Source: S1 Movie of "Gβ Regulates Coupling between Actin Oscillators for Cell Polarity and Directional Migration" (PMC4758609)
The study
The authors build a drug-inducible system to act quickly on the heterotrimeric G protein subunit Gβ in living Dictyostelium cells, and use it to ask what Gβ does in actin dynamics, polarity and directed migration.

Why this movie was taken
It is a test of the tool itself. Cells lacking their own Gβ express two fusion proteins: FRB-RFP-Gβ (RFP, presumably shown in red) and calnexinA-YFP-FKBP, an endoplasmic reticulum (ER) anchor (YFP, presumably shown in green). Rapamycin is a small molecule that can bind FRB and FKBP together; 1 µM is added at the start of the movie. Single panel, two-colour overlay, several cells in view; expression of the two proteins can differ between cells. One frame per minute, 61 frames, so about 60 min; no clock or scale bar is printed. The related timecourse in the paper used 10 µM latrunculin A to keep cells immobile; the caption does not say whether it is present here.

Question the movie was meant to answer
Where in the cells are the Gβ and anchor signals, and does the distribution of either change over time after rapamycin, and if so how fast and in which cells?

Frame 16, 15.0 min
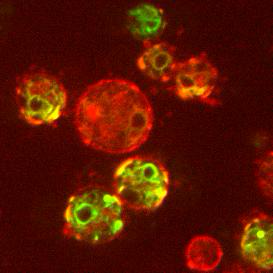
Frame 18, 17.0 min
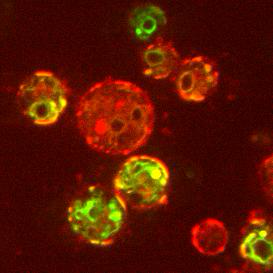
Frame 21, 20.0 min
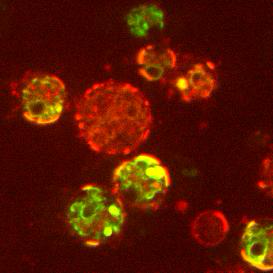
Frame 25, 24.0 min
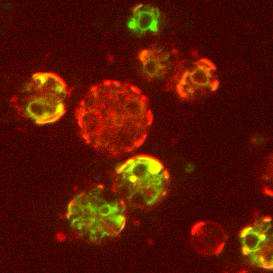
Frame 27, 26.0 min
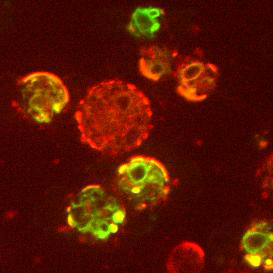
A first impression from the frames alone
Many small Gβ contacts coarsen into a few plates over about 40 min. Frames: the continuous rim becomes beaded from about 13 min and holds a row of short, fairly evenly spaced contacts at 20-32 min. Longer arcs appear from about 38 min, and a few separate plates with dim membrane between them by 49-60 min. Inference: many nuclei form, then compete for a limited anchor supply, as in domain ripening. Early beads may instead mark pre-existing ER contact sites. Splitting and rejoining means the coarsening is not monotonic, and changing focus contributes.

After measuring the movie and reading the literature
Many small forced membrane contacts become fewer, larger
In one large cell (1 of 7 measured), a drug that ties a surface protein to the endoplasmic reticulum first made about ten small patches around the cell edge, which half an hour later had become about six longer plates covering roughly the same share of the edge.

The pattern was measured in one optical plane, and a fall in contact number is significant in 1 of 7 cells. A 3D series, a second large cell and a marker of native contacts would be needed to go further; none is available.

Rapamycin in this strain should pull Gβ to the endoplasmic reticulum. At the cell edge, much Gβ remains at the rim and ER anchor is found with it, so Gβ sits in patches that look like ER-plasma membrane contacts. In the large, anchor-poor cell these patches can be followed around the rim.

There the first reader's observation holds. The rim becomes patchy from about 13 min and carries about ten arcs at 19-30 min (10.1±1.2). At 43-60 min there are about six (6.1±1.1). Arcs lengthen from 8.6 to about 15 px, while the covered share stays at 0.36-0.40. The fall survives three thresholds, Otsu, a rank threshold and the anchor channel (8.2 to 5.5). It is flat to about 40 min and then drops, so not smooth ripening. Early spacing is no more even than chance.

Fewer and longer at constant coverage is what coarsening predicts. Blur could lower the count but would flatten the rim, whereas CV rose from 0.32 to about 0.55. Fitted radius and edge sharpness hardly differ, and neighbours show no common fall. A new section through this cell remains possible. A dark sector opens after 38 min; the fall persists without it.

The cause is untested, and the proposed one did poorly. If scarce anchor made the cell hold many small contacts, the small red cell, with still less anchor, should do so too. It has about two plates by 20 min and no later fall. Cell size explains the starting number as well. Merging is suggested by joining tracks, but merges (19) barely exceed splits (13), and short arcs come and go. The other six cells have rank-threshold trends from -0.30 to +0.29, none significant.

The other movies cannot test it. The paper mentions 'large clusters', and Fig 1C shows small clusters at 2-6 min and larger arcs at 34 min, uncounted; Fig 3, S1, S3, S6 and S7 add no time course of contacts. The nearest study I opened reports light-induced contacts that are stable with minimal lateral expansion. What remains new is a late fall in contact number at constant coverage, in one cell.

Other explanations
1) Change of optical section or rotation within this cell (about 0.2). For: one plane, internal structures shift between frames, number drops within a few minutes near t40. Against: radius 38.5 at t19-24 and t55-60, number unrelated to radius (rho 0.17, p=0.27), outer edge width 3.08 vs 3.15 px (3.62 at t49-54), no common fall in neighbours. Not excluded; the needed 3D test cannot be run.
2) Blur merging beads (about 0.03). Blurring early rims by 4.1 px also gives 5.8 arcs but lowers CV to 0.22; late CV is 0.55.
3) Brightness growth plus clipping (about 0.05). Rank threshold, Otsu and green channel give the same fall. Part of the early lengthening may be brightness: at rank threshold length barely moves before t30 (8.8, 8.2, 9.0 px).
4) One-sided loss and deformation, perhaps under latrunculin (about 0.07 as the whole cause, otherwise contributory). A dark sector opens after about t38; the fall remains without it.
5) Native contact sites seed the first beads: about the origin, not the later fall; untested. In PANC-1 cells rapamycin linkers are used to reveal existing junctions.

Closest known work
Nearest, PMC13523554 (opened at passages): rapamycin-, ABA- and light-induced ER-PM contacts in mammalian cells. Same: an induced tether turns uniform membrane signal into puncta. Differs: light-induced puncta are near steady state in 5 min, then 'largely stable with minimal lateral expansion'; size follows tether abundance without change in density; no later fall in number in passages read. What is left as new: a late fall in contact number at constant coverage, in one Dictyostelium cell.
PMC6547045 (opened at passages): accidental BiFC tethers in plants give puncta at low and larger, merged patterns at high expression; a comparison between cells, with patterns almost identical at 36 and 72 h.
PMC8995094 (opened at passages): tethers lengthen cortical ER by EM (117 to 521 nm with MAPPER-L plus store depletion); no contact count over time in passages read.
PMC3632088 (opened at passages): ER-PM junctions form, slide and dissolve in migrating cells; no coarsening in passages read.
PMC5579110 (not opened, abstract only): model of phase segregation and coarsening on a sphere.

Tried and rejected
Limited anchor sets number or slows coarsening: the small red, anchor-poorest cell speaks against it (the circle slipped in at least one frame, t28, and this cell moves). Repeat in other cells: at rank threshold rho for number left -0.30 (p=0.064), midR +0.29 (p=0.065, number rises), lowL -0.23, topmid -0.01, topright -0.24, small red -0.15; none significant. Small rims hold few arcs, so this is weak evidence either way. Even early spacing: rejected against random placement. Defocus null: rejected as sole cause by CV. Merging versus exchange by event counts: inconclusive. First rim fit used wrong start centres and was discarded.

